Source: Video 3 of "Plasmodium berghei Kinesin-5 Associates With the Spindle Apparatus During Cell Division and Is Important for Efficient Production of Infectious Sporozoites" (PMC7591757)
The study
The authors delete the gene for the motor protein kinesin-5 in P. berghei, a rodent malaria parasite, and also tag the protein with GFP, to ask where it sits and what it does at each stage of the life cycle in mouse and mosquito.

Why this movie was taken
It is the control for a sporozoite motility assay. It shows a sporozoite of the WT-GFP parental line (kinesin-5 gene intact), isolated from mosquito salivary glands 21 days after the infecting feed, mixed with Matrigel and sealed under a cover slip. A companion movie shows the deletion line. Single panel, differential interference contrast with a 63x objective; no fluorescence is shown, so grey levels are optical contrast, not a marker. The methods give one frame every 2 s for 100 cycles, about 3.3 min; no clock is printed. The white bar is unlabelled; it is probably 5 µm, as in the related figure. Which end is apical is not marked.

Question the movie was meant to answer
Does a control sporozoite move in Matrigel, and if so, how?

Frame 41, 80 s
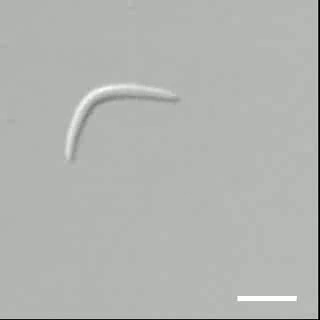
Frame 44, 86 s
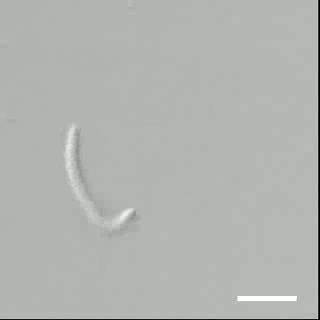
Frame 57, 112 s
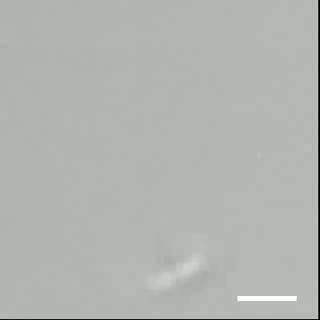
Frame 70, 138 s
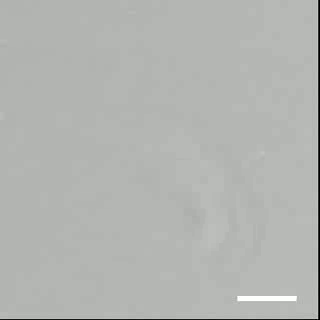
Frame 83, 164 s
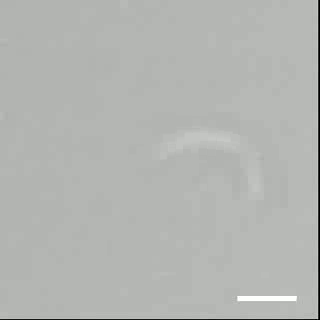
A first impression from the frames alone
Circling sense switches from anticlockwise to clockwise after an excursion out of the plane. Seen: nearly four sharp anticlockwise turns in one plane, then loss of focus, then clockwise circling that continues to the end. Established: other work describes right-handed helices in uniform gels and mainly one circling sense on flat supports (PMC12884444). Inference: the sharp planar phase may be circling supported by a surface such as the cover slip. At 86 s the cell would then leave the interface for the gel and flip, or head the other way in depth, without reversing its motor. That would make one movie contain both a two-dimensional and a three-dimensional gait. Depth and the leading end are unresolved in the blur.

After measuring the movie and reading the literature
Malaria parasite flips its circling direction in gel
One malaria parasite circling anticlockwise in gel tilted out of the focal plane for about twelve seconds and then circled clockwise to the end of the movie, apparently still moving forwards.

One control P. berghei sporozoite in Matrigel changes its circling sense; this is 1 of 1 cell here, and no other movie of the paper shows a sustained switch (0 of 3). No apical marker, depth stack or glass height exists, so the cause is inferred. Centroid turning totals +1,280 degrees, anticlockwise on screen, in frames 1-44 and -1,004 degrees, clockwise, in frames 50-100; frames 60-100 alone give -802.

The switch comes earlier than the deep blur. At frame 44 the leading end hooks up; over 45-47 the body is steep and partly end-on; by 48-50 the tip emerges towards lower right, and at frame 50 almost the whole cell is visible with its concave side now on its right. The tail shortens and follows the tip. A curved cell turns towards its concave side (established), so tipping the orbit plane over inverts the sense on screen without any reversal of the motor. Backing up along the same arc would not give these shapes. An end swap in the blurred frames 54-60 cannot be excluded, but the sense had changed by then. Orbit radius is similar afterwards. Against a simple turned-over copy of the same gait, later motion is slower and stalls more, 11 of 50 steps against 1 of 43, though blur and tilt contribute.

Both glass cells, one per genotype, keep turning clockwise (-2,954 and -3,322 degrees). The other Matrigel cell, from the deletion line, mostly turns clockwise with one brief anticlockwise stretch of 233 degrees, resting on 5 steps against 3. Two cells per condition cannot show that gel causes switching or that genotype is irrelevant.

The first reader's surface story is untested. Nothing marks the glass, sharpness overlaps with that of glass cells, the sign of defocus could not be read and refocusing, notably at frames 92-93, cannot be excluded. The first phase circles opposite to both glass cells, and published accounts disagree about the usual sense, so viewing side or mirroring matters. Leaving one wall, crossing to the opposite wall, and a helix turning over in the gel all remain possible.

The source paper says only that motility is indistinguishable between lines and plots percent motile. The nearest paper opened reports that P. falciparum sporozoites in human skin turn equally both ways. What is left is one clearly visible switch within one cell, consistent with known three-dimensional gliding. Fast z-stacks with an apical marker and recorded glass heights would settle it.

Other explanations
The first three divide the 0.75 for a reorientation.
1. Helix of fixed handedness whose axis turned over in the gel (about 0.3). For: clockwise while focus changes at frames 83-100. Against: handedness unreadable; first phase nearly planar.
2. Same surface-fixed chirality on the opposite glass wall (about 0.2). For: thin film (6 microlitres; thickness inferred); steady blur at frames 61-80 (0.12-0.16); glass cells keep one sense. Against: it comes back to focus still clockwise at 83-100, though refocusing could do that; wall positions unknown.
3. Reorientation by local gel structure without fixed handedness (about 0.25). For: irregular Video 4; equal turning both ways in human skin. Against: each sense here persists for more than two turns.
4. Motor or polarity reversal (about 0.08). For: no marker, slow blurred interval at 54-59, more stalls later. Against: sense already changed by frame 50, tail follows tip through the turn.
5. Optical or editing artefact (about 0.02). Defocus does not mirror an image (established); motion is continuous at 43-53; sharp frames 93-100 are still clockwise.
Remaining 0.15: cannot be told apart from this movie.

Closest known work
Nearest, opened: PMC6748968. P. falciparum sporozoites in human skin turn equally clockwise and anticlockwise; it says the in vitro clockwise preference is lost in 3D. Same: no fixed sense in 3D. Differs: species, tissue, population counts in 2D projection; no single-cell flip in the part read.
PMC12884444 (opened): mainly counterclockwise on flat supports, helices that 'appear to be right-handed' in 3D. Differs: no switch in the passages read. Its stated sense is opposite to PMC6748968 and to both glass cells here; viewing side is unresolved.
PMC8033522 (passages): mainly helical paths in soft hydrogel, similar to Matrigel.
PMC4286792 (passages): ookinetes make left-handed helices; 3D handedness cannot be determined from 2D data.
PMC12583564 (passages): sporozoite curvature changes in Matrigel.
PMC4116596 (sporozoite chirality, 2012) could not be opened, so it may contain a closer case.
Left as new: one visible within-cell switch with its body shapes; no more.

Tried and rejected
Brightness gain saturated the frames; background-subtracted sheets replaced them. Focus change from static background: early and late backgrounds correlate 0.36-0.42, but the structure is mostly compression blocks, so refocusing is neither shown nor excluded. Depth sign from bright versus dark defocus: contrast stays positive in every frame, so no sign and no handedness. Flatness of the first phase: minimum 0.61 with 2 of 44 frames below 0.7; glass Video 2 is similar (2 of 100), glass Video 1 worse (18 of 100), so sharpness neither proves nor excludes a surface. Ten literature searches returned no explicit single-cell switch. All 40 calls are used, so nothing further could be run.

